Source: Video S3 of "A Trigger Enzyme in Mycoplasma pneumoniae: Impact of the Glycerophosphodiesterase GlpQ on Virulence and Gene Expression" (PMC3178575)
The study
M. pneumoniae, a wall-less bacterium that causes atypical pneumonia, has two genes, glpQ (mpn420) and mpn566, predicted to encode enzymes that release glycerol-3-phosphate from deacylated phospholipids. The authors isolated a transposon insertion mutant of each gene and compared them with the wild type in growth, shape, movement, metabolism and effects on host cells.

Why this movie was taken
It is one of three matching movies (wild type, glpQ mutant, mpn566 mutant) used to examine gliding. This one shows the mpn566 mutant, strain GPM82. Cells were dispersed through a syringe, placed in glass-bottom dishes in modified Hayflick medium with 3% gelatine, and filmed at 37°C on a Nikon Eclipse TE2000-E microscope, one image every 2 s for 2 min. Single greyscale panel with black side bars; no fluorescent marker is described. The red, yellow and green lines are drawn tracks of 3 individual cells, not staining. Scale bar 5 µm. No clock is visible in the two frames checked.

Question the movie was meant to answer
How do cells of this mutant move over the surface, at what speed and in what pattern?

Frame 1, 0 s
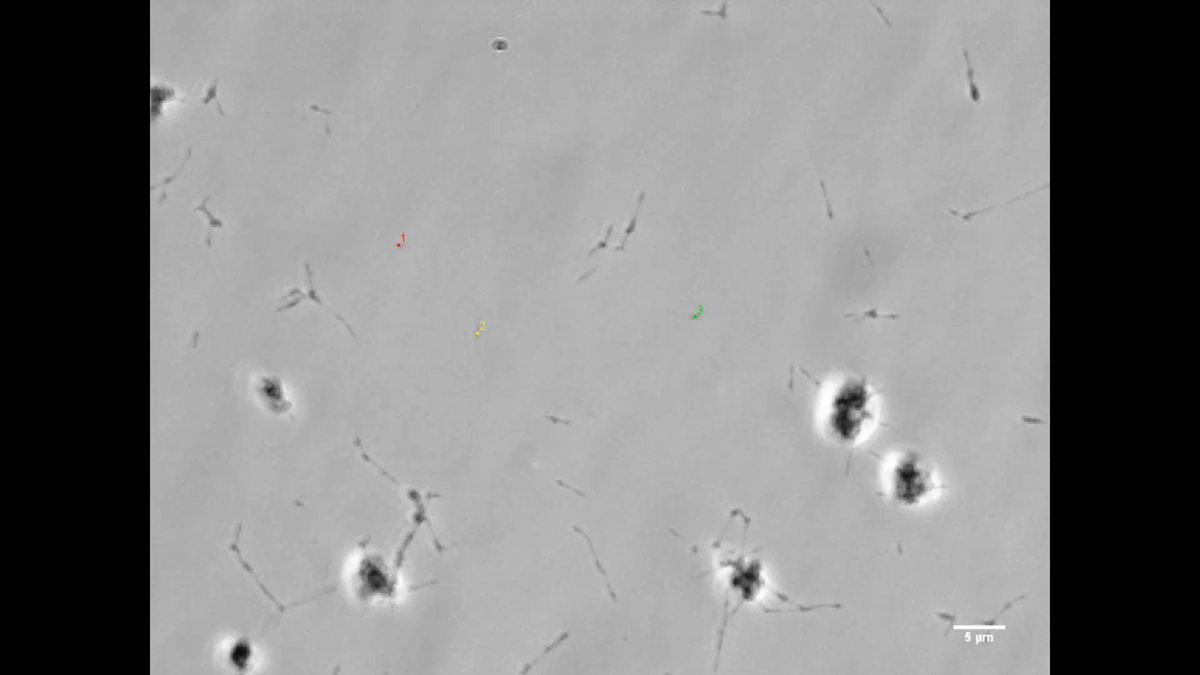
These are *Mycoplasma pneumoniae* cells of the mpn566 mutant, each bounded only by a membrane, so an internal protein cytoskeleton rather than a wall gives the cell its elongated shape. From other work, one pole carries the attachment organelle, where the adhesin P1 and partner proteins grip sialylated glycans, probably supplied here by serum glycoproteins coating the glass. Its motor, powered by the cell's metabolism, pulls the cell forward organelle first, and gliding helps the bacterium spread over airway epithelium. MPN566 is predicted to release glycerol-3-phosphate from deacylated phospholipids; the test is whether losing it changes the speed or pattern of gliding, directly or through lipid metabolism.

At the start, the mutant is attached as short single cells, thin filaments with local swellings, and branched groups. Several filaments span about 4 µm or more, so some are probably cells joined end to end or still linked after division. Thick, dark clumps with slender cells projecting from their edges show that syringing left many cells stuck together. The mutation has therefore not abolished attachment or elongated shape. The three tracked cells lie apart from the clumps, so neighbours should hinder them little; their tracks are still points, and one frame cannot show which cells glide.

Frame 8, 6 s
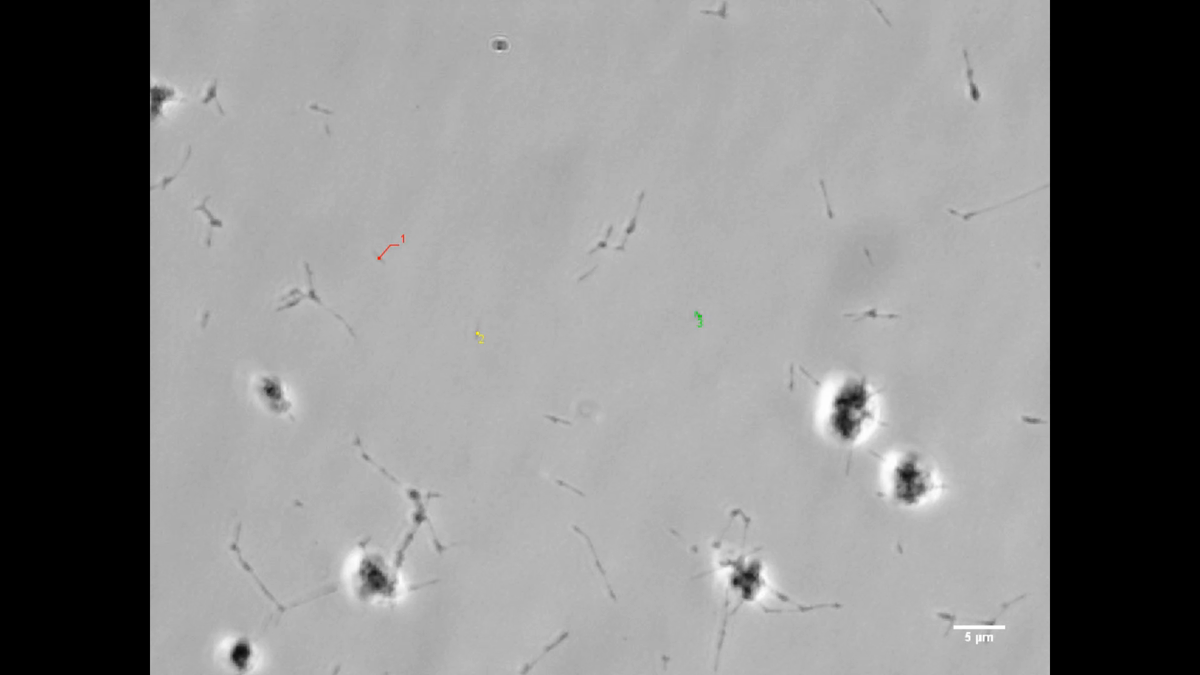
The mpn566 mutant glides, so MPN566 is not essential for the gliding motor, although its loss could still change speed or turning. Tracked cell 1 covers about 2.5 µm and bends its path by roughly 50° partway, moving at about 0.6 µm/s. In other work, wild-type cells glide at a similar order of speed, about 0.3 µm/s on average in one study and up to 1 µm/s (PMC8498583). An untracked short cell left of the branched group advances about 2 µm along its own long axis, as expected if an organelle at its leading pole pulls the body. A second untracked cell, near the left edge, glides more than 1 µm up to an anchored filament and lies against it.

Gliding is uneven between cells: cell 3 stays in place while its body swings to new orientations, as if held at one end, and cell 2 hardly moves, so it may be pausing or strongly held by its adhesins. The branched groups and clumps stay put, probably because their organelles pull in opposing directions or too many contacts anchor them. Three tracks over a few seconds cannot yet separate a mutant effect from ordinary cell-to-cell variation.

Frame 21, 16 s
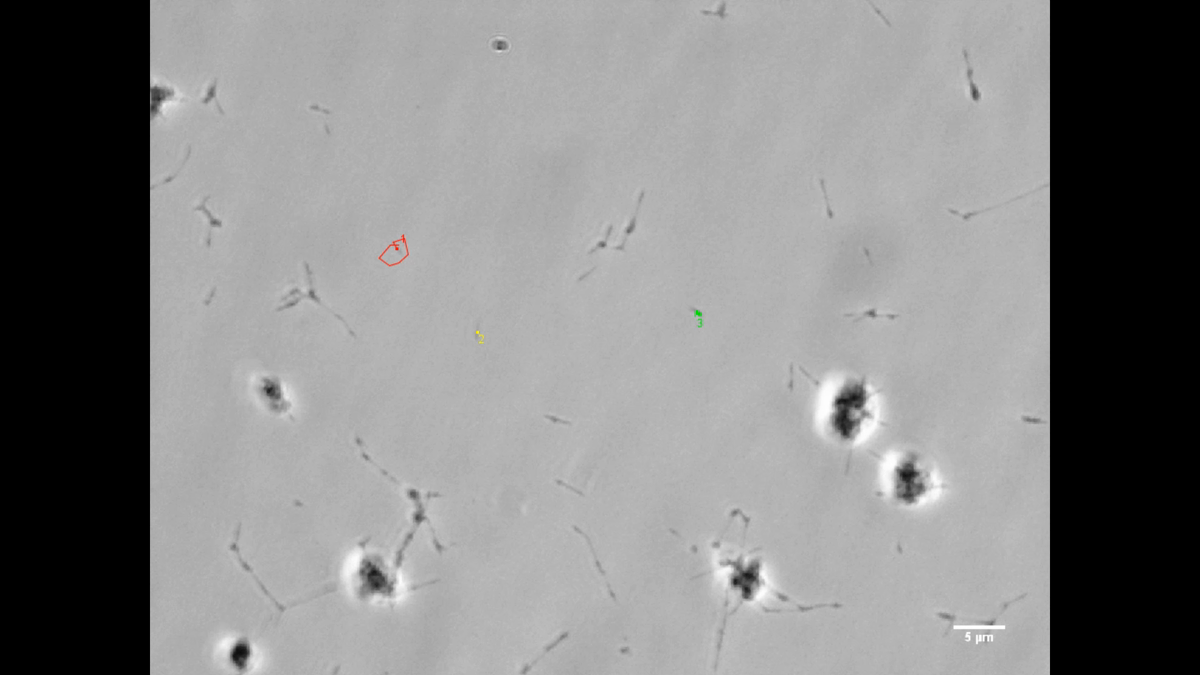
Tracked cell 1 is gliding but curling back on itself, so its motor works well while the cell gains little ground. It travels about 7 µm at roughly 0.55 µm/s, slowing in its last steps, yet ends only about 2 µm from where the interval began. It nearly closes a loop 2-3 µm across, then turns inside it. Its turns keep the same sense, which suggests a persistent asymmetry, probably a bent body or an organelle pulling off-axis, rather than random reorientation. The companion wild-type movie also shows cells closing loops, so the loop need not come from losing MPN566.

The short cell beside the branched group advances another 2 µm or so, then slows almost to a halt, and a small cell near the bottom edge glides about 4 µm. The small cell at the left-edge filament glides past it, then vanishes in open view, so it probably let go of the glass. Cell 3 stays at its site while its body swings around, and cell 2 stays put, attached but not progressing. Clumps and filaments remain anchored.

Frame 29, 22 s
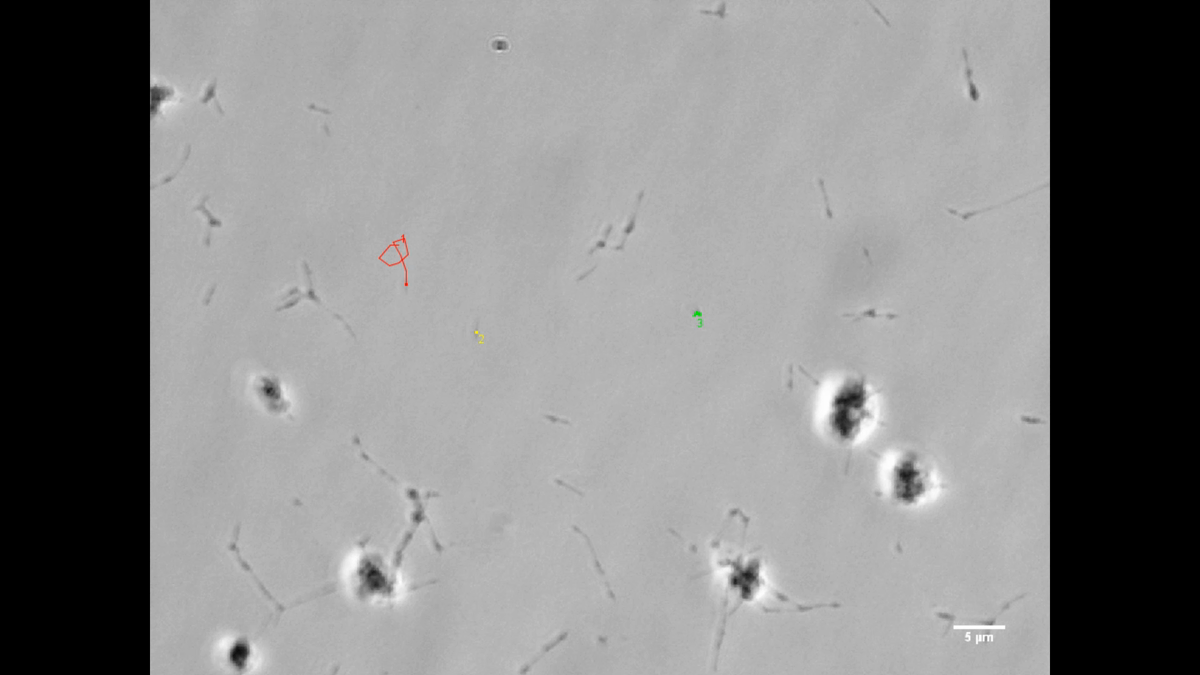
Tracked cell 1 leaves its loop and glides about 3.7 µm in a nearly straight, gently curving run, so almost all of its travel now becomes displacement. It moves at about 0.6 µm/s, close to its circling speed: the first 2 s are slower and the next two steps faster. The motor therefore seems to work at a similar rate whichever way the cell is steered. This weakens my earlier idea of a persistent asymmetry. A flexible body or shifting alignment of the attachment organelle is a likelier guess than a fixed bend.

The small cell near the bottom edge keeps gliding, about 2.5 µm at roughly 0.4 µm/s. The short cell beside the branched group, which had been slowing, has almost stopped, so a cell that can glide also pauses, perhaps because its adhesins release slowly. Cell 3 still jitters, its body apparently swinging around its attachment; cell 2 and the clumps stay anchored.

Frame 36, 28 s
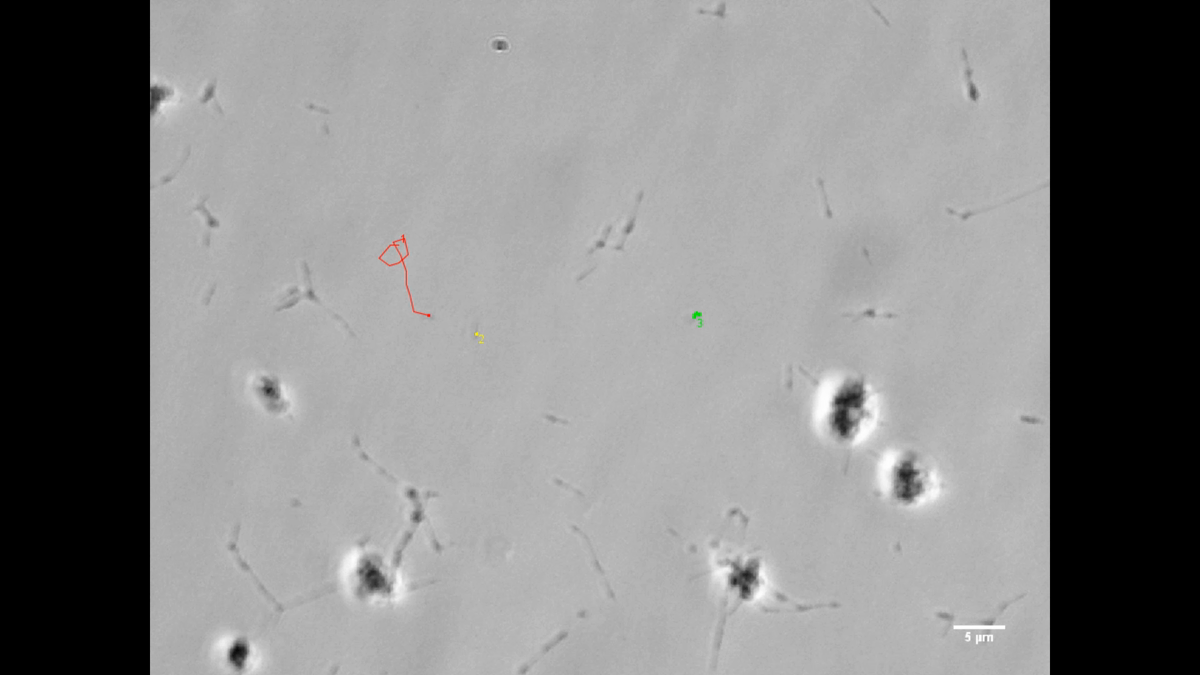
Cell 1 glides straight on for about 4 s, then swings about 60° off its heading and keeps its pace. It covers roughly 4.3 µm at about 0.6-0.8 µm/s, and its two fastest steps come just before and across the turn. Propulsion therefore does not visibly pause while the cell changes direction, which fits steering by a brief realignment of the leading organelle or a flex of the body, though the movie cannot show the organelle. An abrupt turn after a straight run also argues further against a fixed bend as the sole cause of circling.

The small cell near the bottom edge moves about 3 µm at a steady 0.5 µm/s, so at least two mutant cells sustain gliding. The short cell beside the branched group remains stopped; cell 2, the filaments and the clumps stay anchored. Cell 3 again gains no ground, but its faint body points in a different direction from one image to the next. It therefore seems to pivot about a held end, driven either by its own motor or by thermal motion.

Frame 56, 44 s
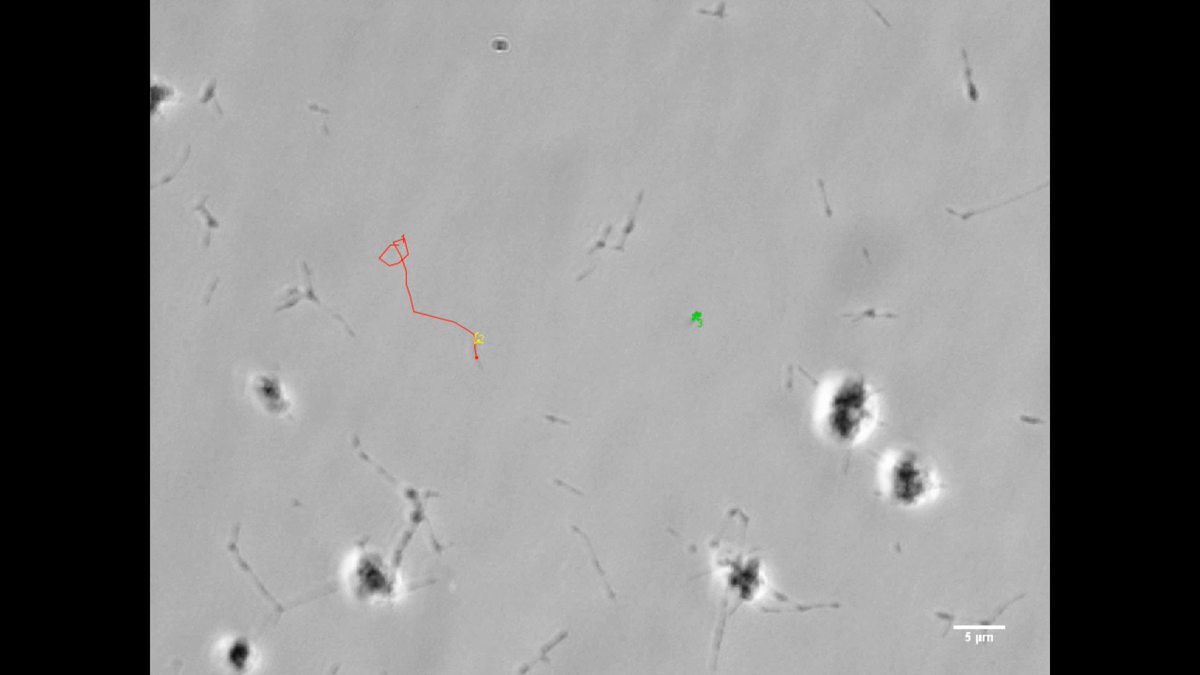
Cell 1 glides straight into stationary cell 2 and stalls, the first sign that contact with a neighbour can interrupt a tracked cell's gliding. It covers about 4.7 µm in 8 s, averaging 0.6 µm/s, with the longest step just before contact. Its position then holds for about 4 s, until its track leaves on a heading about 50° away, roughly along cell 2's long axis, advancing about 2.2 µm in 4 s, its usual pace. During the hold a faint body already lies on the exit side of cell 2's mark, so cell 1 probably swung alongside cell 2 and slipped past. As it leaves, cell 2's mark shifts about 0.7 µm and the body that lay on the opposite side is no longer seen there, so cell 2 moved a little too and the tracks may have exchanged identities. Unlike the previous turn, this one follows a pause, so direction changes need not share one cause.

Contact need not stop a cell. The small bottom-edge cell keeps gliding at about 0.45 µm/s, reaches the anchored filament there and crosses it within about 6 s, slowing only slightly. Cell 3 still swings at its site, and the short cell beside the branched group and the clumps make no clear progress.

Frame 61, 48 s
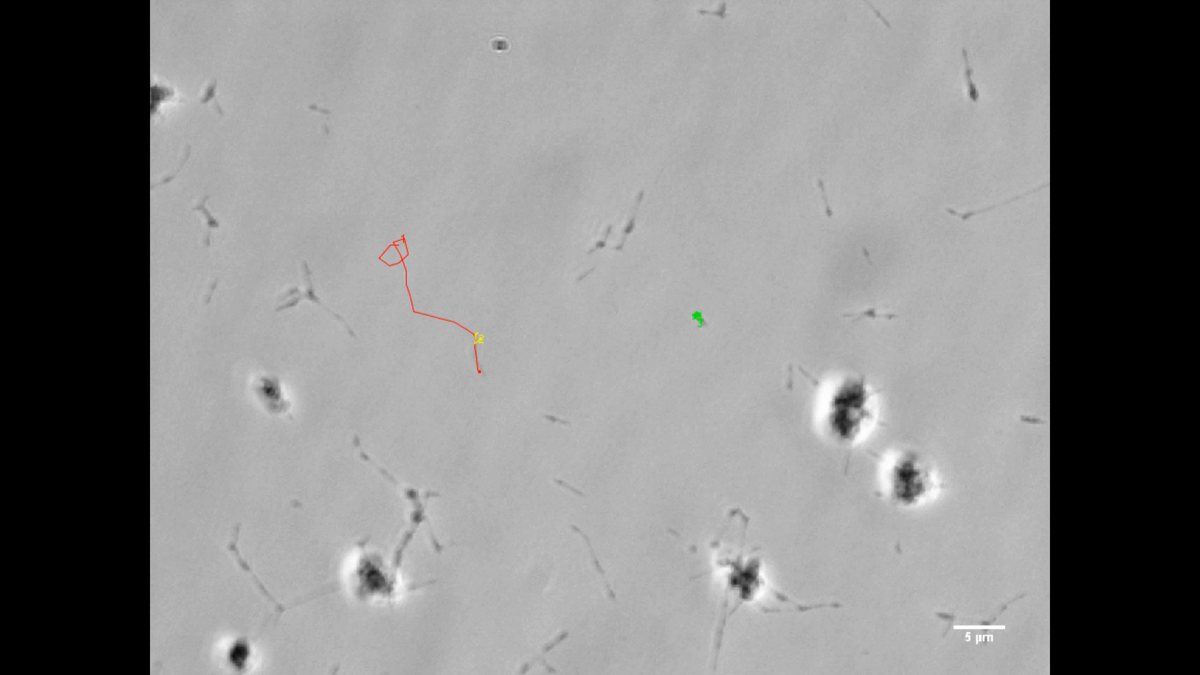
The departing cell at cell 1's track glides on past the encounter, then almost stops, so escaping a neighbour does not commit it to a long run. Its tracked position advances about 1.2 µm in the first 2 s, roughly 0.6 µm/s, then only about 0.3 µm in the next 2 s, on nearly the same heading. The faint body shifts less than the tracking mark in that first step, so part of the step may be mark placement. A speed like cell 1's before contact fits the same motor resuming work, but does not settle identity, because cell 2's mark hides anything beneath it. The slowdown comes in open space, so it is probably a pause from slow adhesin release, or residual drag from the neighbour, rather than a new collision.

Cell 3's mark jumps by up to 0.8 µm within its old cluster as its body swings to the other side, pivoting rather than gliding. The small cell that crossed the bottom-edge filament emerges on its far side and glides on toward the border of the field at about 0.3 µm/s. The clumps and branched groups remain anchored.

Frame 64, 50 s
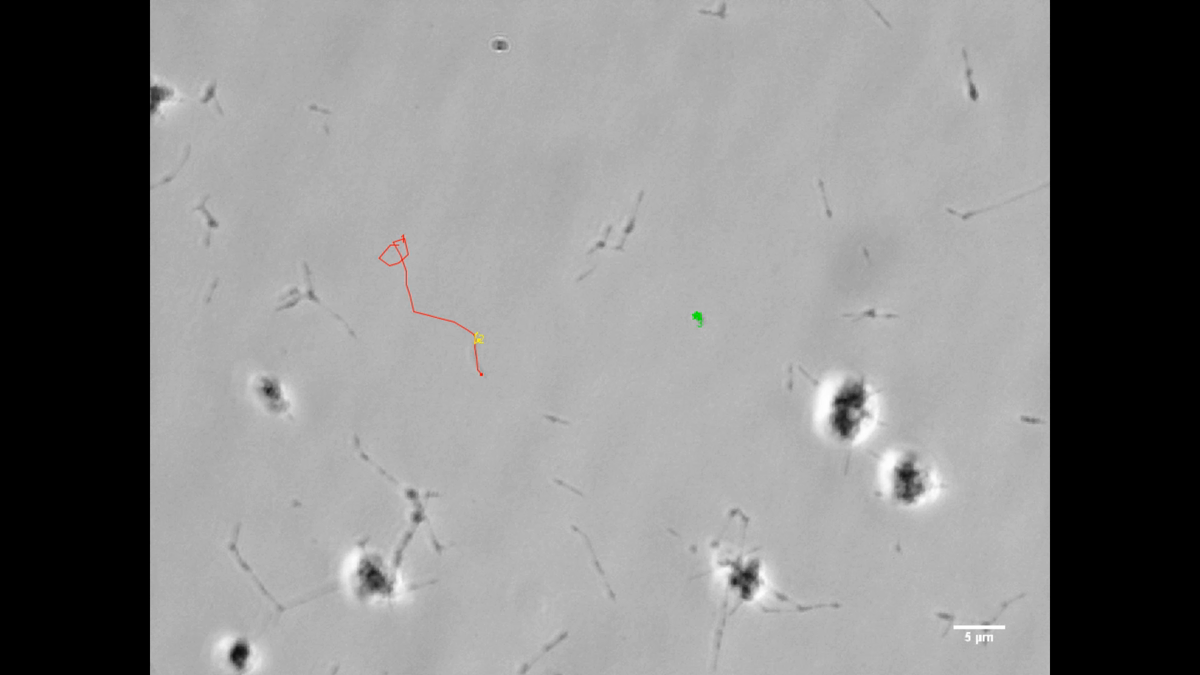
The departing cell on cell 1's track remains nearly stalled, so the slowdown is more than a single slow step. It gains only about 0.3 µm, at 0.1-0.2 µm/s against roughly 0.6 µm/s in its runs, while neighbouring anchored cells hardly shift. The latest steps veer slightly from the preceding heading, but they are too short to establish a turn. With no visible obstacle ahead, its organelle is probably held by slowly releasing adhesins, or its rear is still dragged by cell 2. The drawn marks hide too much of both bodies to choose, or to settle which cell left the encounter.

Cell 3's mark falls back toward its earlier position, as expected of a body swinging about a held end rather than gliding. The small cell that crossed the bottom-edge filament reaches the border and leaves the field, so it has glided for nearly 50 s with no long stop. The clumps and branched groups stay anchored.

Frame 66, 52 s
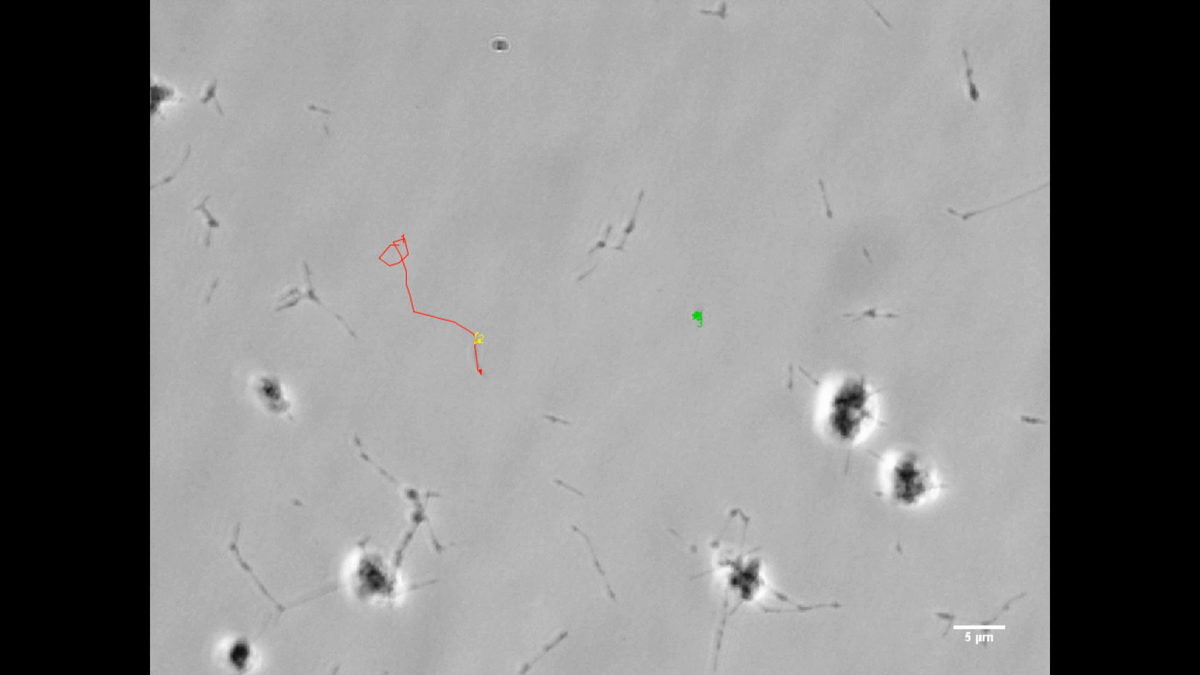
The departing cell on cell 1's track has now stopped making headway, so the slowdown after the encounter has become a stall. Its mark folds back by roughly 0.3 µm instead of advancing. That is about the size of cell 3's jitter, and in other work *M. pneumoniae* glides organelle first without reversing, so this is more likely a held cell flexing, or a small error in mark placement, than backward gliding. Its adhesins are probably still bound while the motor makes no net progress. Residual drag from cell 2 remains possible, but the marks hide any link. A stall like this cannot be blamed on losing MPN566, since wild-type cells also pause in other work.

A small cell between the isolated small clump and the bead-like filament chain looks more elongated without moving away, perhaps because it is loosely tethered and tilting. Cells 2 and 3, the filaments and the clumps stay anchored.

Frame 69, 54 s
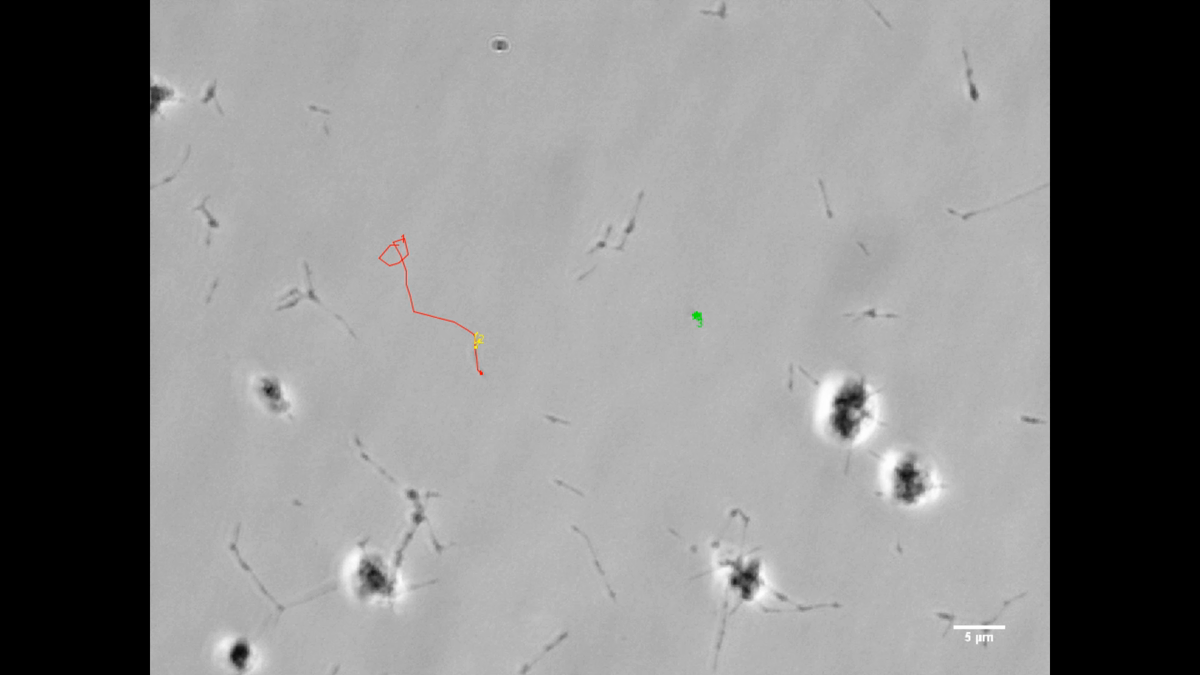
The departing cell on cell 1's track is still stalled, now for about three frames, so its adhesins are probably holding it while its motor makes no net progress. Cell 2's mark meanwhile extends about half a micrometre along its long axis toward the stalled cell. If real, cell 2 may be starting to move or being pulled by a residual link between the two, but one step this size barely exceeds the jitter seen in cell 3, and the marks cover both bodies.

A small untracked cell near the hazy patch on the right also shifts about half a micrometre, roughly along its axis, and looks more elongated while its anchored neighbours stay put. This could be slow gliding at about 0.3 µm/s or a tethered body tilting; the next frames must show whether it persists. Cell 3, the filaments and the clumps remain anchored, so no cell makes a clear run here.

